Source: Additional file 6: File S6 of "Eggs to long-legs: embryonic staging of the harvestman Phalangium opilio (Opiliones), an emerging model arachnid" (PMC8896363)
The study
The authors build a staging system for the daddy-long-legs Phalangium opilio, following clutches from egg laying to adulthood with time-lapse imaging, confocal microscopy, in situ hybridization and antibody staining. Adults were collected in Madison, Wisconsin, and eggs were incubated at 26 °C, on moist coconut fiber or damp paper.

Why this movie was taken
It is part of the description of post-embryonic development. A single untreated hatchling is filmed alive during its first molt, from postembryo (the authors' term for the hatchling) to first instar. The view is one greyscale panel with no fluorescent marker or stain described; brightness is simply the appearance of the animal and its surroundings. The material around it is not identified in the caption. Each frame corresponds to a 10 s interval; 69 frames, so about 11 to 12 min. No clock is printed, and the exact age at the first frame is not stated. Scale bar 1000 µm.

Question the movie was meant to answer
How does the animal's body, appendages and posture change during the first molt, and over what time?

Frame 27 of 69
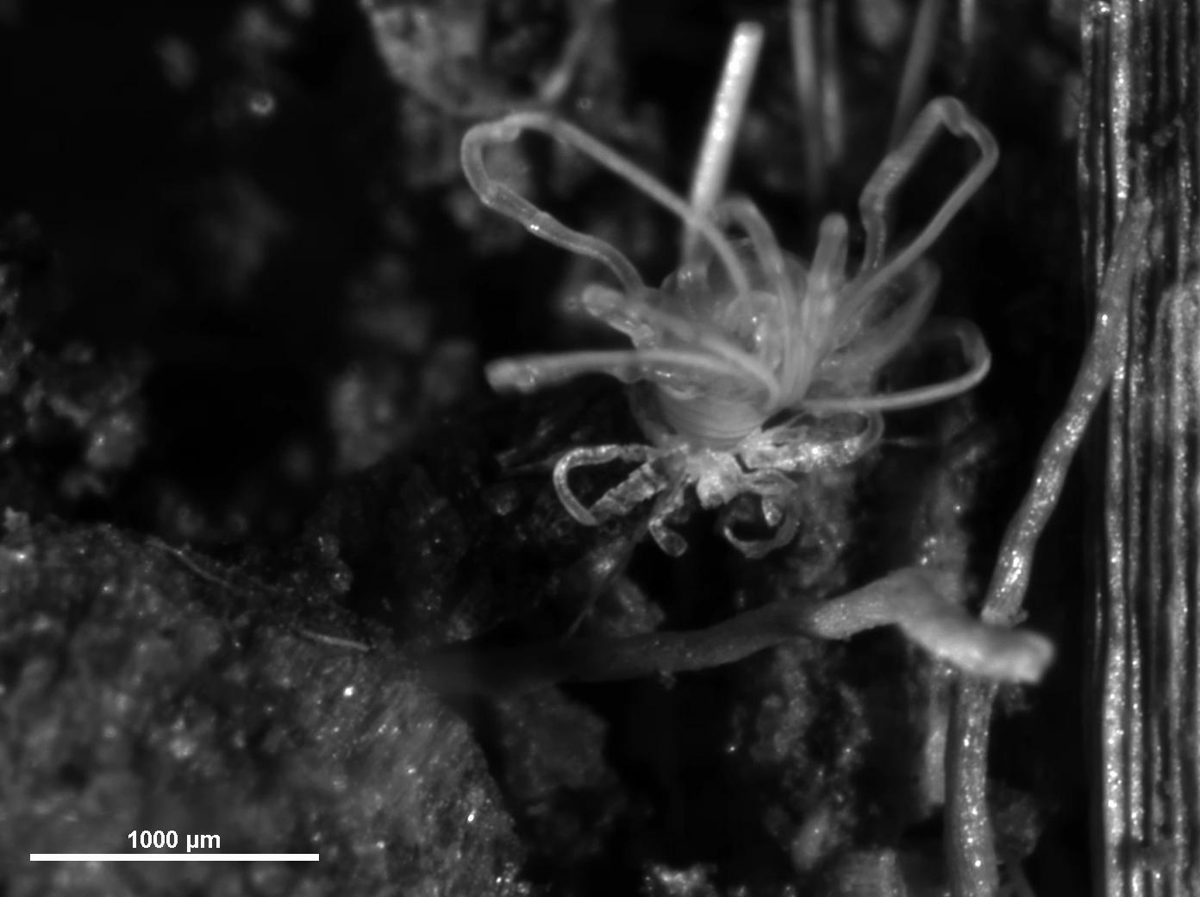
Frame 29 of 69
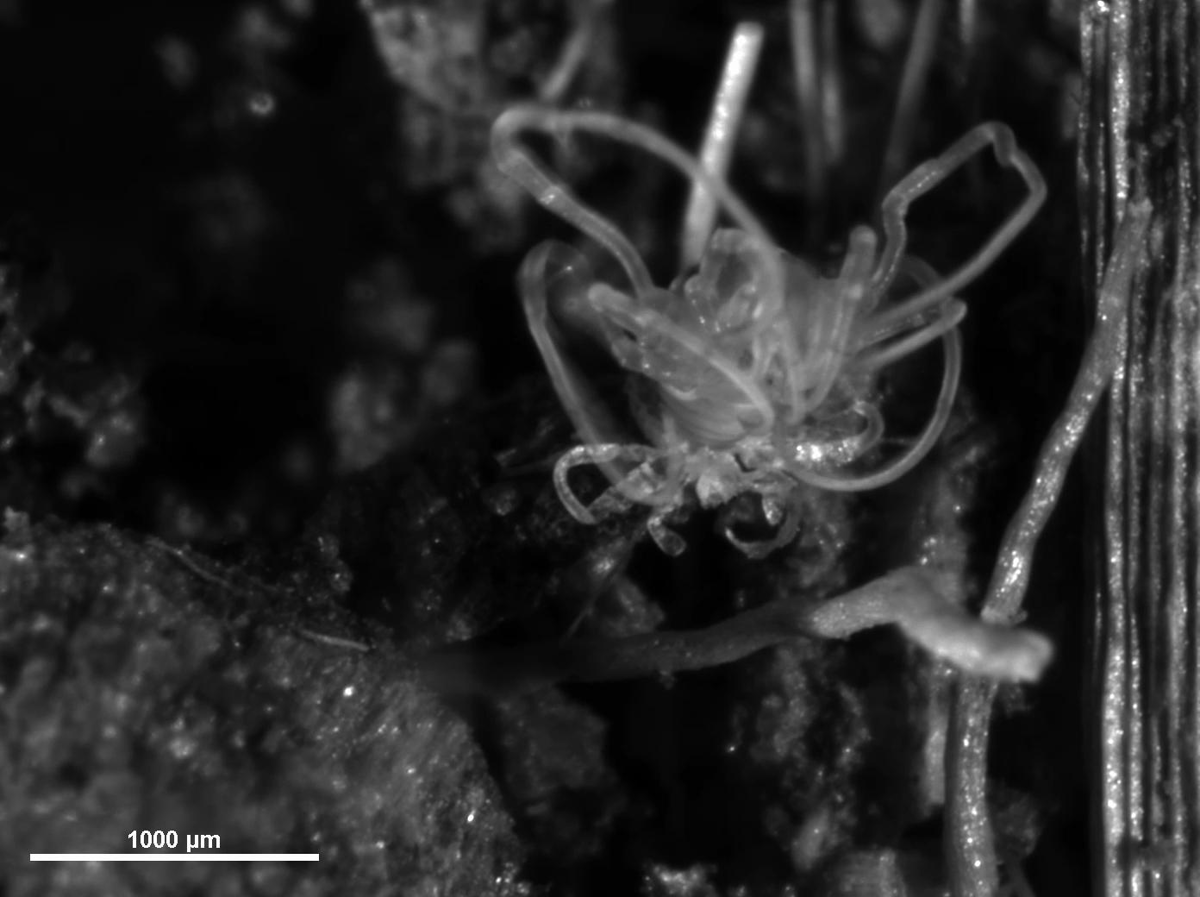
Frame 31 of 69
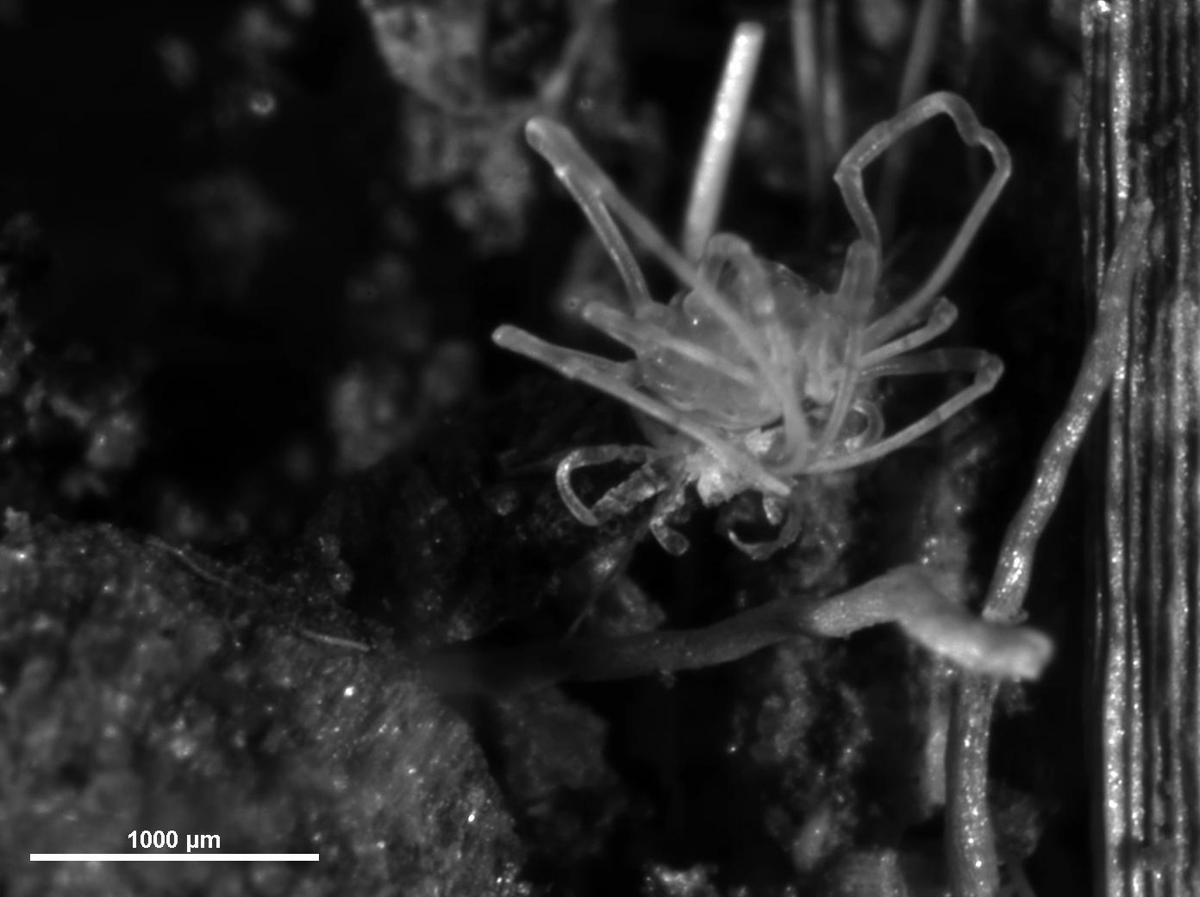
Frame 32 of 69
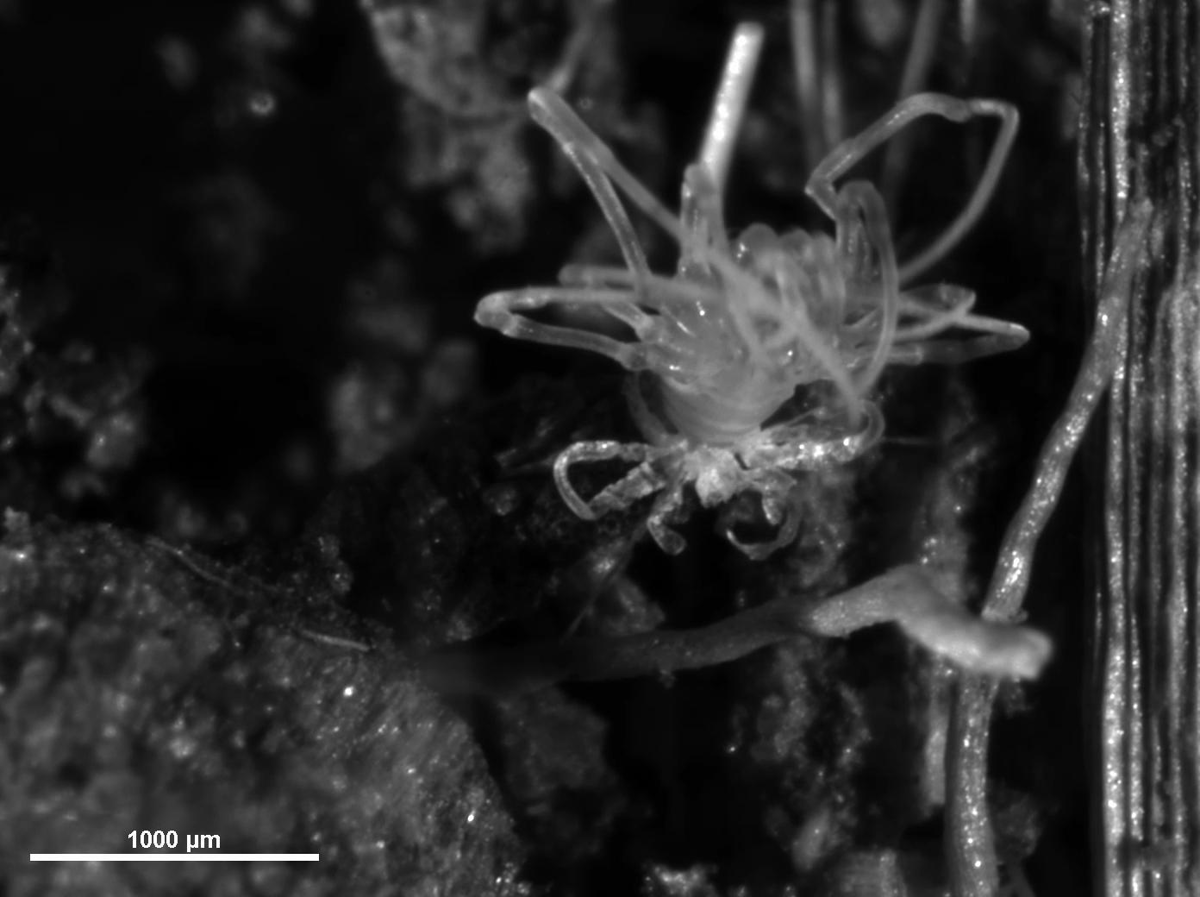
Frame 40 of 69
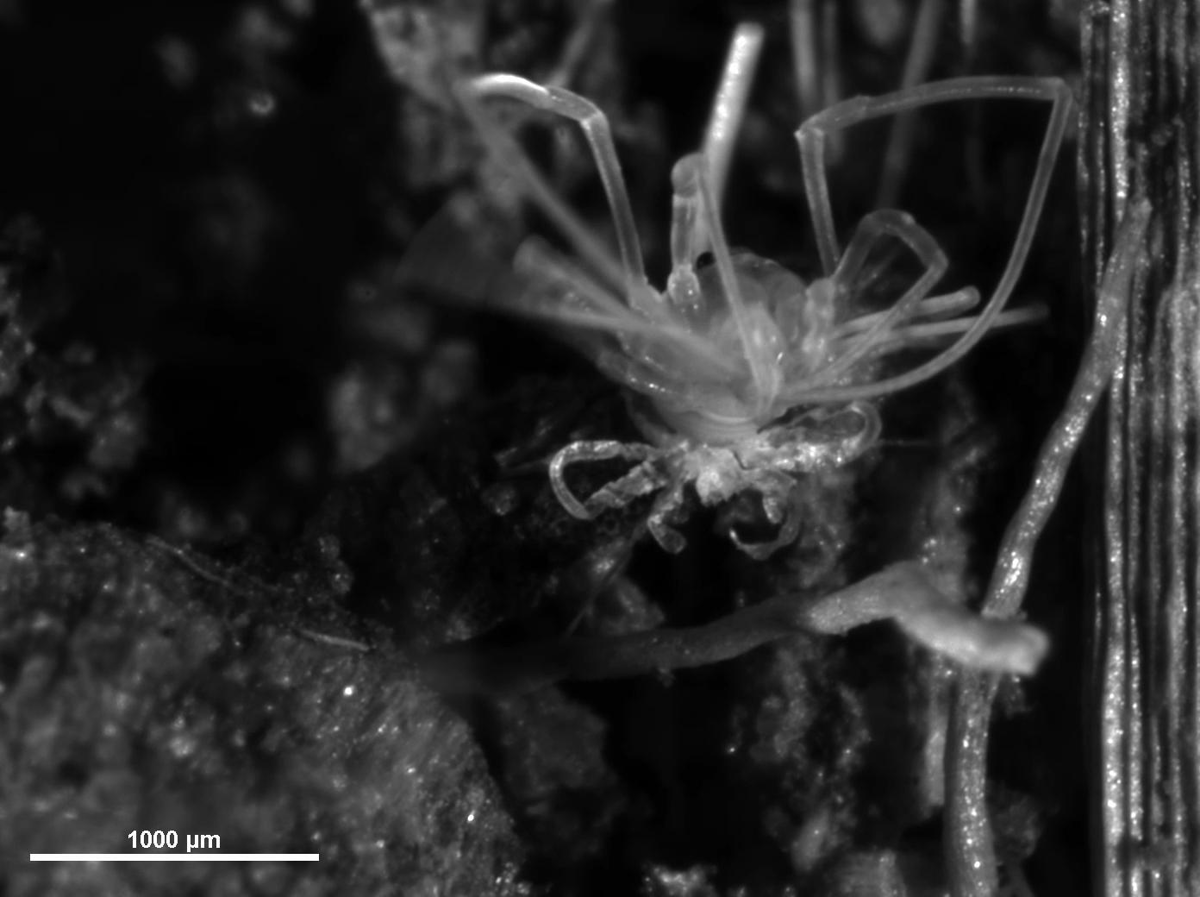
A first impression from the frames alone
First-molt hatchling gathers its leg ends at the mouthparts and releases them in order, shorter legs first and longest last. Frames show slender distal stretches from both sides converging on one midline site for about 3 to 4 min while the proximal stretches lengthen outward. Shorter legs then drop away at about frames 48 to 50, before the long ones. Older harvestmen are reported to draw legs through the mouthparts when molting. If the hatchling does this, the behaviour is already complete at the first molt, before any practice. Release order may simply follow sheath length, or the animal may handle the legs one by one. No grip is resolved.

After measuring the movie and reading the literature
Hatchling harvestman works molting legs at its mouthparts
In one filmed first molt, a baby daddy-long-legs gathered the ends of its new legs beside its mouthparts for about four minutes and then let them go within 30 to 40 seconds; no grip was resolved and no shortest-to-longest release order can be claimed.

A harvestman has to get very long, soft legs out of its old skin. In this film one hatchling does so for the first time. The first reader saw leg ends gathered at the mouth and released shortest first. The gathering stands; the order does not.

Three right shorter legs hang free by frame 48 and left ones follow, but both longest legs leave the midline in the same 10 s step as the last shorter one. The longest 2 of 8 falling in that last group has a chance of 0.11, and right-then-left fits as well.

From about frame 23 to 49, some four minutes, distal leg stretches from both sides meet at one spot, measured in 19 of 25 frames. In the two longest legs, the traced lengths grow meanwhile, for example from 0.95 to 1.36 mm in the left proximal part, with tilt uncorrected.

Are tips just stuck in old skins? For most legs, no. Skins shorten early and become still by about frame 25, and the same measure detects the earlier movement. The meeting spot wanders over 0.38 mm, rising with the body at frame 26. Free tips are clear at frames 31 and 34, probable at 37. Nor is it a single hold: two of eight legs swing away at frame 29 and seem to be back by 33.

Are mouthparts involved? A bright lateral appendage extends to the spot in 15 of 18 frames while legs are gathered, and in 0 of 8 frames scored after they part, when a folded pair is seen. That pair looks more like pedipalps than chelicerae. At frame 50 a dark V is uncovered near the spot, then a dark point about 0.07 mm from its mean position. This fits cheliceral fingers, whose teeth darken before hatching, but frames 62-69 do not confirm it. Scoring was not blind and frames are not independent. No grip is resolved. I put contact at about 0.75; wet legs clinging beside the mouth remain possible. Stretching, cleaning and extraction cannot be separated.

Fig. 13 shows an early molting frame and the result, and the text describes no leg handling. Hatching in File S5 lacks gathering. The nearest paper I opened says only that harvestmen hang by all leg pairs while molting. Mouthpart handling in older harvestmen is background I could not open. What is left is a modest extension to the first molt, in one animal; side views of siblings would test the grip and the order.

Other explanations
A. Tips still inside old skins (0.05 for most legs): fits f12-24. Against later: static skins, site moving with the body, 2 clear free tips. A hidden tip of a single leg cannot be excluded.
B. Wet soft leg ends cling together or to the underside with mouthparts merely near (0.15). For: no grip resolved, would move with the body. Against: 2 of 8 legs leave and seem to come back (f29-33); appendage reach in 15 of 18 frames ends when legs part.
C. Foreshortening only (0.05). Against: shared endpoint over 19 measured frames in varied body positions and dispersal at f48-50.
D. Order set by leg length: not supported (0.11 by chance); right-then-left or the simple end of a bout fits as well.
E. Ordinary grooming instead of help with extraction: not separable here; it would still be mouthpart contact.

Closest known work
Nearest opened: PMC8328409 (molt passages): says harvestmen hang by all four leg pairs while molting, citing Gnaspini 2007, and knows of no study of molting and loss of particular legs. Same: harvestmen and legs in molting. Differs: no mouthpart contact, no hatchling.
PMC8896363 (source, opened): same movie; no account of leg handling.
PMC10332453 (opened at molt passages): juvenile leg loss and adult form, no molting behaviour.
Recalled, not opened: Gnaspini 2007 chapter and older work (Juberthie, Edgar) are said to describe older harvestmen drawing legs through the mouthparts; Juberthie may cover the first molt. Ten searches found no open description.
Left as new: at most, a timed record in 1 animal of probable handling at the first molt, continuing after the leg skins have gone still.

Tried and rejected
Length order of release: tested, not supported. Tips held in skins: skin-motion correlation with still background and earlier skin movement as controls, rejected for most legs after about f25. Paired bright structures as chelicerae: my first reading, dropped as primary after checks in favour of pedipalps. Looking for dark cheliceral tips at f62-69 to confirm the dark spot: not resolved. Automatic dark-spot search f44-49 found only other gaps, so the spot is not seen during gathering, when legs cover it. High-pass enlargement showed no closed claw. Hand coordinates carry roughly 10-15 px error; scoring was by one reader and not blind.

